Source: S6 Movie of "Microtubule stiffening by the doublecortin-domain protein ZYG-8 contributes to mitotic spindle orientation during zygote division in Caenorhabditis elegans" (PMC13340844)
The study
The authors ask what ZYG-8, the only Doublecortin-family microtubule-binding protein in C. elegans (related to human DCLK1), does for microtubules and for mitotic spindle positioning in the one-cell embryo. They compare embryos with ZYG-8 mutated, depleted by RNAi or overexpressed with controls.

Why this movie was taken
It is the second live example of a zyg-8(or484ts) mutant at the restrictive temperature; an untreated embryo at the same temperature is shown in another movie. This temperature-sensitive mutation lies in the first doublecortin domain; worms were moved to 25 °C as L4 larvae for 15 h before use. GFP::TBB-2 (β-tubulin, shown in white) labels all microtubules. Single panel, one embryo, super-resolved confocal at the spindle plane. No clock, labels or scale bar in the two frames seen. The methods give 1.962 s per frame and 0.115 µm per pixel for this imaging series, probably valid here; playback is 10 times accelerated. Which end is anterior is not stated.

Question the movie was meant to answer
What do the astral microtubules look like, and how do they and the spindle behave during division in this mutant?

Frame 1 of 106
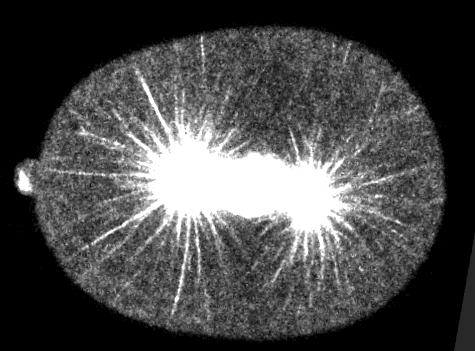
This is a one-cell *C. elegans* embryo in mitosis, with its spindle built between two centrosomes. Each centrosome nucleates spindle microtubules toward the chromosomes and astral microtubules toward the cortex. In normal embryos, cortical dynein complexes pull on astral microtubules, and the pull is stronger at the posterior. The spindle therefore shifts posteriorly, rocks and elongates in anaphase, and the first division is unequal. Those forces depend on microtubules that grow long enough, and are stiff and stable enough, to reach the cortex and hold. The movie asks what happens to them when the first doublecortin domain of ZYG-8 is compromised.

Here a compact bipolar spindle lies near the cell centre, slightly tilted from the long axis, probably at metaphase or just before anaphase. GFP::TBB-2 saturates the spindle and centrosomes, hiding the chromosomes and any early separation. The small tubulin-positive body outside one end is probably a polar body, which would make that end anterior; the centrosome nearer it carries the larger aster. Both asters still nucleate many microtubules. Some nearly reach the cortex, but many fade partway, either because they end there or because they leave the focal plane. Most look fairly straight, so this frame alone shows no clear defect.

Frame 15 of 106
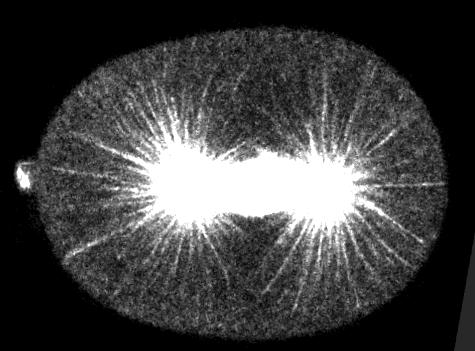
The spindle starts to lengthen and swings into line with the long axis, over about 27 s at the stated frame rate. Its tilt first increases slightly. Late in the interval it reverses, as the two centrosomes move crosswise in opposite directions and the probable posterior one advances toward its pole while the other retreats slightly. This fits early anaphase elongation plus a turn driven by unequal cortical pulling, but the saturated spindle hides the chromosomes, and a single reversal is not yet sustained rocking.

The probable posterior aster now nearly matches its partner, with filaments reaching the cortex at its pole, so the earlier size difference may partly have reflected that centrosome lying off the focal plane. A long microtubule or bundle recurs along one path to the anterior-side cortex, whereas many others change between moments. A few curve or kink, perhaps through bending or cortical contact. So the mutant asters still reach the cortex, and reduced stiffness or stability remains undemonstrated here.

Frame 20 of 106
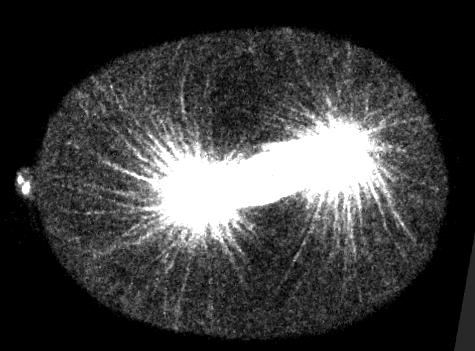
The spindle does not settle on the long axis. It swings about 15° off it in roughly 10 s, starting slowly and then speeding up. The probable posterior centrosome moves farthest, toward one lateral cortex and its own pole, while the anterior one moves less, to the opposite side and slightly inward. Pole spacing grows by about 10% (roughly 1.4 µm) and the spindle midpoint shifts about 1.5 µm posteriorly, so elongation, posterior displacement and turning run together. This fits stronger posterior dynein pulling in anaphase and the onset of transverse oscillation, although the swing has yet to reverse. The mid-spindle bulge narrows, probably as chromosomes separate.

A microtubule or bundle linking the posterior aster to its polar cortex persists, then slants and fades as the centrosome moves away. A neighbour kinks briefly. Cortical anchoring with a moving base could bend them, as could drag or focus changes, so this does not isolate a ZYG-8 effect. The mutant asters evidently still support large cortical forces, probably transmitted through their microtubules.

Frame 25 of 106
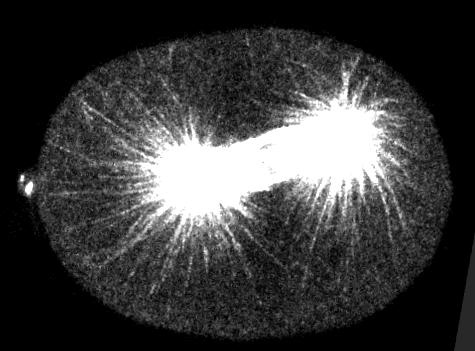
The posterior centrosome's lateral swing stalls near one side of the cell. Over about 10 s it moves another 1.7 µm sideways, mostly in the first half, then stops. The spindle's tilt peaks at about 16° and slips back by only about 2°, because the anterior centrosome drifts steadily toward the same side. The spindle as a whole therefore slides roughly 1.5 µm toward this cortex, while pole spacing grows slightly. The posterior pole has not yet swung back, so full rocking remains unshown. Opposing pulls may now balance there, or compressed microtubules may resist a closer approach.

Between that centrosome and the nearby cortex, a microtubule or bundle bends sharply, then appears as a short, thick stub with a bright tip. Compression buckling would fit, but so would cortical gliding or overlap. On the far side, several filaments curve and fewer reach the cortex, through shortening or loss of focus. Small tubulin-poor gaps open and persist at mid-spindle, probably a thinning midzone or chromatin excluding tubulin, supporting but not proving anaphase.

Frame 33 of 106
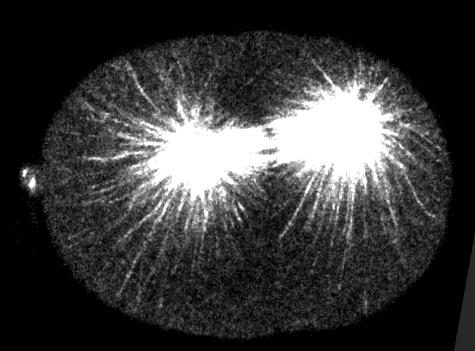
The spindle now shows a real rocking reversal. Over about 16 s the posterior centrosome first resumes its drift toward the lateral cortex, so the earlier stall was only a pause. It comes closest after about 10-12 s, then begins to turn back. The anterior centrosome keeps moving toward that same cortex throughout, by about 2.4 µm, and late on the two poles therefore move in opposite directions. The tilt rises to about 17° and then falls to about 9°, while the whole spindle has slid some 2 µm sideways. Pole spacing hardly changes, so this is mainly rotation and sideways shift, probably from cortical pullers on opposite sides alternately dominating, with microtubule springiness helping restore the axis.

The mid-spindle gaps grow late into a row of slits across the spindle, separated by bundles running pole to pole. This probably reveals interpolar bundles as the midzone thins, strengthening the case for anaphase.

Several microtubules now look curved or wavy around the anterior aster, and one posterior microtubule hooks near the cortex. Low stiffness in this mutant would fit, but a moving aster also bends microtubules anchored at the cortex.

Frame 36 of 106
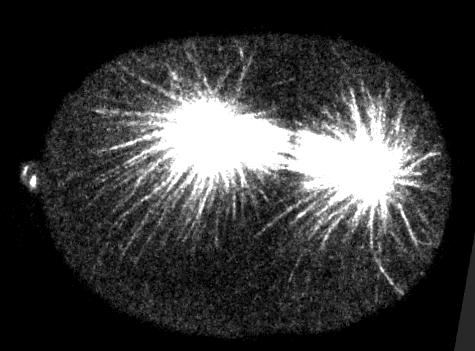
The spindle swings right through the long axis in about 6 s at the stated frame rate, so rocking now spans both sides. The posterior centrosome sweeps fastest and crosses toward the opposite lateral cortex, while the anterior one moves the other way. The tilt passes from about 9° on one side, through zero, to about 10° on the other. This speed and overshoot fit cortical dynein on the newly approached side winning while pullers on the other side detach, rather than mere recentring. Pole spacing grows only slightly, and the midzone slits persist without clear widening.

Filaments beneath the posterior aster turn by about as much as the spindle, so the aster seems to rotate with it, apparently held firmly at its centrosome. Near the cortex ahead, one microtubule hooks sharply and another long one kinks; a third hooks beside the anterior aster. Softer mutant microtubules could buckle this way, but rapid aster motion against the cortex could do the same, and both asters still reach it.

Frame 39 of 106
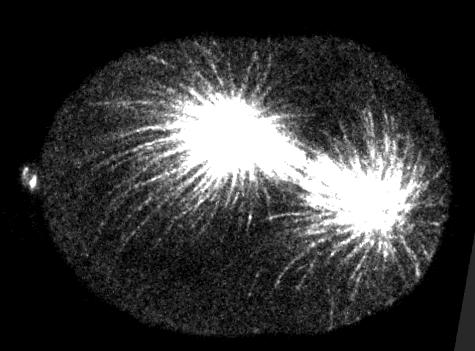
The spindle keeps swinging toward the lateral cortex it had begun to approach, more than doubling its tilt to about 25° in about 6 s, with no reversal yet. Posterior pulling probably still dominates on that side: the posterior centrosome moves sideways, while the anterior one barely moves laterally and is drawn about 2 µm inward toward the posterior. Pole spacing stays flat or shortens slightly instead of growing. The posterior half-spindle also turns less saturated and streaky, so the spindle may be tipping out of focus.

Microtubules now curve together. On the side facing the cell interior, filaments of both asters leave their centrosomes turned with the spindle, but their outer parts bend back against the rotation. That pattern fits bases that rotate while distal parts lag through cytoplasmic drag or cortical attachment, so my earlier picture of asters rotating with the spindle holds mainly near the centrosomes. Such widespread bending suits flexible mutant microtubules, though rapid rotation might also bend normal ones. The long kinked posterior microtubule bows further, then is lost, through depolymerisation or defocus.

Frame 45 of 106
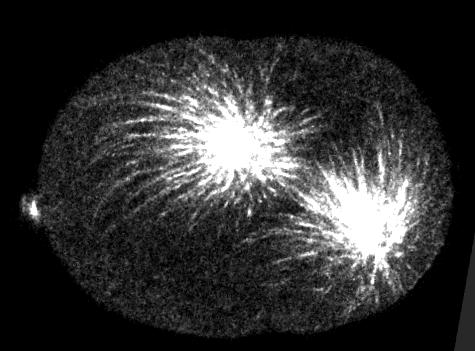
The posterior centrosome keeps drifting toward the same lateral cortex, but the swing slows: the tilt rises only from about 25° to just under 30° in roughly 12 s, without reversing. Pole spacing barely changes, so pulling and restoring forces may be nearing balance.

The embryo now begins cytokinesis. Shallow indentations, each about 0.7 µm deep, appear on both lateral cortices near mid-length, and the dense band between the asters gives way late to thinner streaks. Midzone bundles may be thinning, or the spindle may be leaving the focal plane. The polar body also slides steadily around the anterior end; this could be whole-cell rotation, known in normal embryos just before division (PMC6803361), which would carry the spindle out of focus.

Curved microtubules persist in both asters, sweeping into long arcs beside the anterior one, despite slower spindle rotation. Drag from a fast swing therefore explains them less well. Low stiffness in the mutant fits, but slow relaxation, cortical anchoring or cytoplasmic flow could also bend them.

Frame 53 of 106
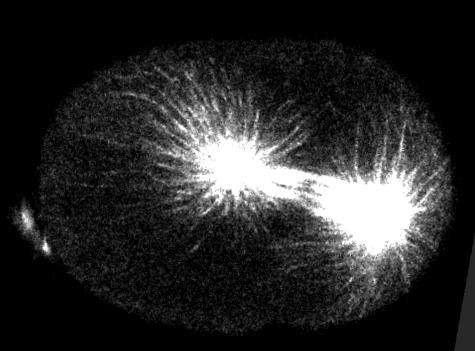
The spindle lingers at its maximum tilt for roughly 8 s, then swings back, from about 30° to 20° over the next 8 s, mostly at the end. The anterior centrosome does most of the turning by moving back toward the long axis, while the posterior one recedes only slightly from its cortex. Posterior pulling has probably weakened on that side, letting opposing pullers or microtubule springiness win.

The dense band between the asters reappears almost at once, so its earlier loss was mainly defocus, not bundle thinning. Slits then reopen near its posterior end, fitting a loosening anaphase midzone. Early furrowing becomes one-sided: the indentation on the side where the posterior centrosome lingers deepens modestly to a little over 1 µm, while the opposite one flattens. The nearby posterior aster may bias contraction toward that side, or cell rotation may expose a different part of an uneven ring.

Long filaments on the anterior aster still arc toward the anterior pole, keeping the bend of the previous swing through the pause and early return. Simple drag should have relaxed or reversed it; cortical anchoring, flow or altered mutant stiffness could sustain it. Several posterior microtubules facing the far cortex remain nearly straight, so bending is not universal.

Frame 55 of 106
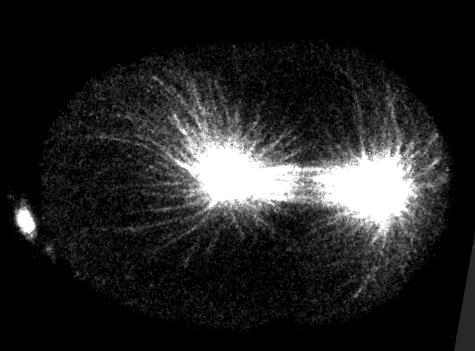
The return swing speeds up and the spindle nearly regains the long axis, its tilt falling from about 20° to 6° in roughly 4 s. The posterior centrosome now does most of the turning, sweeping away from the cortex where it lingered, while the anterior one moves modestly the other way. Pole spacing hardly changes. This fits net pulling having shifted to the opposite posterior cortex, perhaps aided by elastic recoil.

The midzone slits merge into a paler stretch across the spindle, crossed by fine pole-to-pole streaks. This could be anaphase thinning, but the cytoplasm dims and the polar body enlarges in the same moment, so a step to another optical plane may account for much of it.

Posterior microtubules that were nearly straight now lean and bow anteriorly toward the cortex being approached. Their outer parts bend ahead of the rotation, unlike drag, so compression or cortical gliding is likelier. On the trailing side, a long filament bends anteriorly, as lagging or anchoring would produce. Straighter filaments also appear on the anterior aster's newly approached side. Softness in the mutant remains plausible but unproven.

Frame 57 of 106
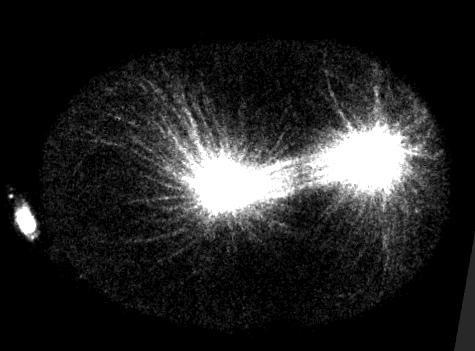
The spindle swings straight through the long axis without pausing, going from about 5° on one side to about 10° on the other in roughly 4 s. The posterior centrosome covers most of the distance while the anterior one moves modestly the opposite way, and pole spacing barely changes. Elastic recentring alone should slow near the axis, so this overshoot points to cortical pullers, probably dynein, winning on the side being approached. The paler midzone, crossed by pole-to-pole streaks, keeps its extent despite the rotation. That fits anaphase thinning, but since the pallor began with a change of optical plane that has persisted, it does not prove it.

Microtubule bending changes just as fast. On the leading side of the posterior aster, one microtubule now stands nearly straight, while its neighbour leans anteriorly at its base and kinks back upright farther out. That outer part lags the rotation, so drag or cortical attachment fits it better than the forward bending I described earlier. The curved trailing filament gives way to a nearly straight one, through release or replacement. Some curvature is therefore transient, so mutant softness remains unproven.

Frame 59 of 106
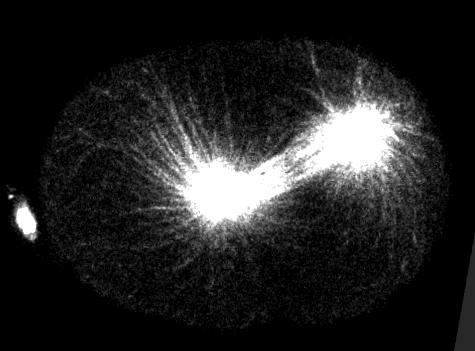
The spindle keeps swinging toward the same lateral cortex with no sign of slowing, its tilt rising from about 10° to just over 20° in roughly 4 s. Cortical pullers on that side, probably dynein, therefore still win over spring-like restoring forces. The posterior centrosome travels about three times as far as the anterior one, moving sideways and slightly inward along an arc. Pole spacing stays nearly constant, so this is rotation rather than elongation. The midzone becomes a slanted set of streaks following the new axis, and its pale stretch partly fills in, so no further thinning is shown.

On the leading side of the posterior aster, the kinked microtubule leans more anteriorly at its base while its outer part stays steep, sharpening the kink. On the trailing side, a nearly straight filament gives way to faint arcs whose outer parts lag. Both fit drag or cortical attachment while the base moves; mutant flexibility could exaggerate them. Most long filaments on the anterior aster's near side remain fairly straight.

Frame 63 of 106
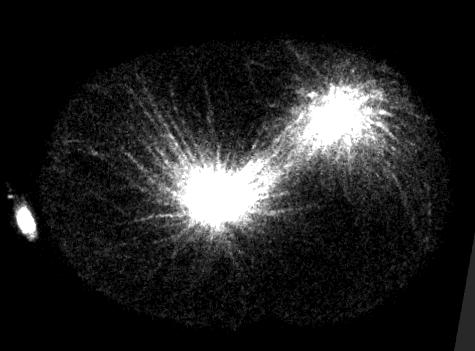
The swing loses speed as the posterior centrosome nears the lateral cortex. Tilt rises from just over 20° to about 28° in the first 4 s, then gains only a few degrees in the next 4 s, without reversing. Lateral pulling, probably by dynein, is nearly balanced by restoring forces. The centrosome keeps drifting inward along an arc while the anterior one barely moves, and pole spacing stays flat or shortens slightly, so the spindle may be tipping out of plane. The posterior half-spindle fades into sparse streaks late on, through midzone thinning, defocus or both; the same kind of fading was reversible in the previous swing.

The kinked leading microtubule fades out, but a straighter, more slanted filament soon reappears on almost the same path between the aster and the cortex. The same microtubule may have dipped out of focus and relaxed, or a new one may have replaced it; either way this contact path survives the approach. On the pole-facing and trailing sides of the posterior aster, filaments form shared arcs that leave toward the posterior pole and bend back along the cortex. One long arc persists as rotation slows, so drag alone explains it poorly; cortical attachment or mutant flexibility could sustain it. Many anterior filaments stay straight.

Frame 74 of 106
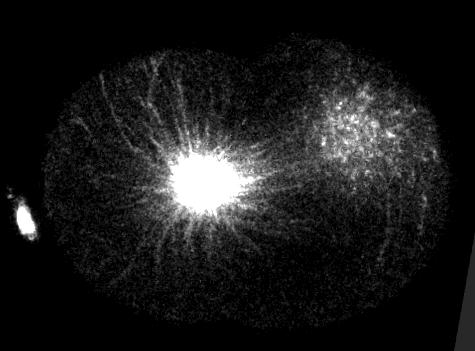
The spindle reaches its widest tilt, about 36°, before turning back. The swing creeps only a few degrees further, and the posterior centrosome stays near the lateral cortex for about 12 s. Its saturated centre then breaks into scattered puncta, so it probably leaves the focal plane, as expected if many astral microtubules are seen nearly end-on. Centrosome disassembly could add to the loss, but the anterior centrosome stays dense. Over the last 10 s both poles move back, the puncta toward the long axis and the anterior centrosome the other way, and projected tilt falls to about 20°. The midzone also dims, but with one pole out of plane, its thinning and true spindle length cannot be judged.

Cytokinesis now looks convincing: over the second half, a furrow deepens on the cortex the spindle had approached, while the opposite side stays only shallowly indented. The stronger furrow thus forms on the side the posterior aster visits. Unequal furrowing is known in normal embryos (PMC6803361 discusses mechanical effects on it).

Several long anterior microtubules, straight earlier, become wavy or kinked late, some close to the cortex. The anterior centrosome moves only modestly toward that cortex, so rapid-swing drag explains this poorly. Compression, cortical flow or low stiffness in the mutant fits better.

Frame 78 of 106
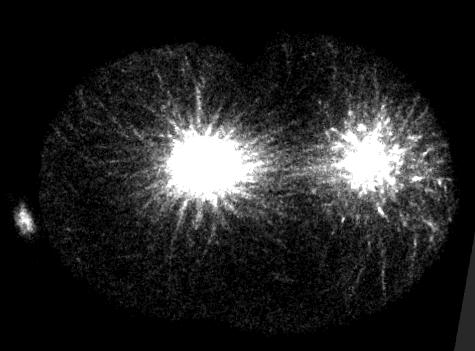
The spindle rocks back onto the long axis in about 8 s, its projected tilt falling from roughly 20° to nearly zero. The anterior centrosome moves steadily toward the furrowing cortex while the posterior one accelerates away from it, so opposing cortical pull, probably with elastic recoil, still turns the spindle during cytokinesis.

The posterior puncta sharpen into radial streaks, then a saturated centrosome returns abruptly as the polar body dims. A focal-plane change or cell rotation explains both, so the earlier puncta were defocus, not centrosome disassembly. Only sparse streaks link the poles, but the plane is still changing, so they need not mean that the midzone has thinned. The one-sided furrow sharpens; the opposite cortex barely indents.

The wavy anterior microtubules are replaced by shorter, mostly straighter ones, through turnover or the new plane. Short, bent segments crowd the posterior cortex, yet a nearly straight filament reaches toward the far cortex. Bending thus remains uneven, and mutant softness plausible but unproven.

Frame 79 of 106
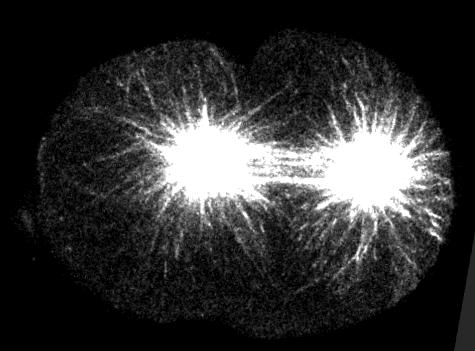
The spindle still holds a robust set of interpolar bundles in late anaphase. Dense pole-to-pole bundles now link the centrosomes, with a thick one on the side away from the furrow. They appear within about 2 s, just as both asters fill out and the polar body almost vanishes, so this is a focal-plane change rather than new assembly, and the sparse streaks seen just before were its out-of-plane view. Slits remain between the bundles.

The spindle stays almost on the long axis, with the posterior centrosome slightly farther from the furrowing cortex; that small shift could be real or optical. The one-sided furrow looks sharper, and the opposite cortex shows a shallow indentation.

Many posterior microtubules are fairly straight and reach toward the cortex, so the apparent short, bent segments were partly out-of-plane pieces. Yet a long anterior filament arcs toward its pole, another follows the furrow's flank, and posterior ones curve toward mid-cell. Cortical contact or flow could shape these, as could mutant softness.

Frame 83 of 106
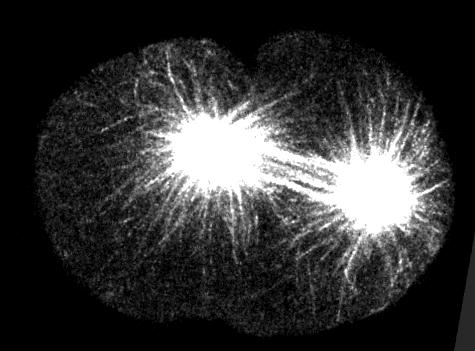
The spindle swings off the long axis again, away from the furrow, so rocking continues well into cytokinesis. Over about 8 s its tilt rises fairly steadily from near zero to about 15°. The posterior centrosome travels farthest, toward the cortex opposite the furrow, while the anterior one moves toward the furrowing side and slightly inward. Pole spacing barely changes, so cortical pullers, probably dynein, still turn the spindle rather than lengthen it. The interpolar bundles and slits rotate intact, and the furrow deepens little, if at all.

The posterior aster now looks asymmetric. On its trailing side, several long microtubules stay nearly straight, as tension or unobstructed growth would allow. On its leading side, one leans anteriorly, then bends sharply and seems to continue to the cortex; another lies along the cortex. Buckling as the centrosome approaches, or cortical gliding, fits both. A long, gently bent anterior microtubule persists for about 6 s while its centrosome moves only modestly. Mutant softness could exaggerate these shapes, but remains unproven.

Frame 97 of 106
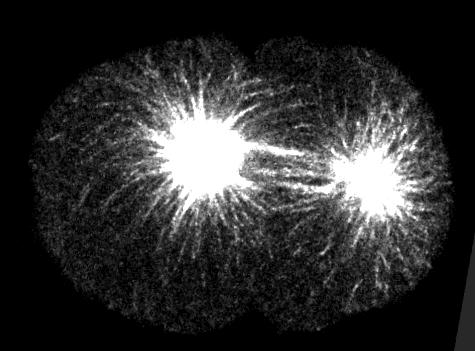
The rocking dies down as the spindle elongates modestly. Its tilt peaks early at about 16°, then falls to about 8° over roughly 20 s, far slower than earlier swings. The anterior centrosome moves outward from mid-interval, adding about 5-7% to the pole spacing. Cortical pullers, probably dynein, may now be weaker or better balanced across the cell.

The interpolar bundles separate and thin, with wider slits, while both poles stay visible, fitting late anaphase. The posterior saturated mass shrinks and becomes irregular late, as normal posterior centrosomes do when pulled apart in telophase, though defocus caused similar loss before. The shallow side of the furrow deepens to about 3 µm and aligns with the first, which becomes shallower instead of advancing. Cytokinesis now looks two-sided; cell rotation could bring different parts of one unequal ring into view.

On the posterior aster, a thick filament with a bent tip appears, then straightens. Later both asters carry many shorter, gently curved or wavy filaments, even though rotation is slow. Rapid-swing drag cannot explain these; cytoplasmic flow, furrow ingression or mutant softness could.

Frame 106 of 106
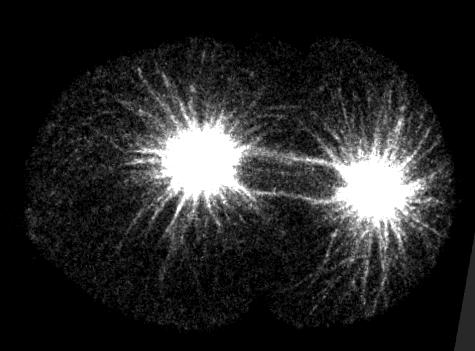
The spindle has almost stopped rocking and is held in late anaphase or telophase as cytokinesis continues. Over about 18 s its tilt changes only a few degrees and pole spacing grows only slightly, so cortical pulls, probably by dynein, are now weaker or better balanced.

The several midzone bundles give way to two flanking ones around a tubulin-poor core with faint streaks. Loss of central bundles fits telophase, but an optical section through a hollow barrel would look alike, and the change coincides with the posterior centrosome refocusing. That centrosome breaks into puncta, then returns large and saturated, so its earlier shrinkage was mainly defocus, not disassembly.

The later furrow deepens slightly while the first becomes broader and less distinct, so division is unfinished.

Many microtubules of both asters are now straight or gently curved toward the cortex, though one long posterior arc crosses its neighbours and a few faint anterior filaments still bend well short of the cortex. The mutant can thus build long, force-bearing asters; whether they bend abnormally needs the control comparison.

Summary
Two centrosomes grow astral microtubules, and cortical pullers, probably dynein, use them to shift and rock the spindle. Times assume 1.962 s per frame. At 0 s the mutant spindle is compact, near the cell centre, probably in metaphase. By about 27 s it lengthens and aligns; by 37 s it shifts toward the presumed posterior while beginning to swing. It then rocks repeatedly across the long axis: about 17° one way near 55 s, 31° the other way near 90 s, 36° back near 128 s, and about 16° the other way near 165 s. The posterior centrosome usually travels farthest. Elongation is mostly early (0–70 s), stops during the widest swings, and resumes after about 130 s. Shallow furrowing starts near 88 s, is deep on one side by 143 s and two-sided later. Rocking fades by about 188 s. At 206 s the poles are roughly 50% farther apart than at the start, flanking bundles span the midzone, and division is unfinished.

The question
This movie answers partly. The mutant asters are large and many microtubules reach the cortex, so the mutation does not abolish long microtubules or strong pulling. Many astral microtubules bend, hook or kink: hooks and kinks in frame 36, a long anterior arc in frames 53–55, a sharpening kink in frames 57–59, and curved filaments in frames 85–97. Against the untreated embryo at the same temperature (S7 Movie), the difference is visible. Filaments in the outer asters stray from the radial direction by about 8° (anterior) and 11° (posterior) in the control. The mutant starts similar, at about 6–8° and 12°, then rises to about 14–20° and 18–36°. It stays high, about 14–18° and 20°, in frames 85–97, when rocking is slow. The other mutant (S5 Movie) lies between, at about 12° and 19°. Softer microtubules fit, but wider rocking, compression, cortical attachment, flow and focus changes also bend filaments. With one control and two mutants, bending is greater here, but a stiffness cause is unproven.

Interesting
1. Rocking is slow and wide. Opposite peaks come about 35–39 s apart, giving a cycle near 70 s and peak-to-peak swings of about 50–67°. The control embryo cycles in about 22 s over roughly 10°, and published normal embryos in about 18 s with a largest swing near 27° (PMC13712525). The other mutant also makes one slow swing of about 55°. Prolonged cortical attachment or softer microtubules, which resist displacement less, could explain both features. Fairly sure of the difference, not its cause. Test: track centrosomes in time-stamped mutant and control embryos, varying dynein activity.

2. Elongation stalls. Pole spacing falls about 5–7% between frames 36 and 60, then recovers, whereas the control spindle lengthens almost steadily. The other mutant also barely elongates during its large swing. Lateral pulling may replace pulling along the axis, but spindle tipping is an alternative. Moderate confidence. Test: track both poles in 3D and sever the midzone by laser to compare anterior and posterior pulling.

3. The furrow changes sides. The first shallow indentations are on both sides (frame 45); the deeper one is where the posterior aster lingers (frame 51). It then deepens strongly on the other side after the opposite swing (frame 74), and by frame 106 the first side is again the sharper. Aster proximity may bias furrowing, or cell rotation may show different parts of an unequal ring. Low confidence. Test: image myosin and the membrane in 3D.

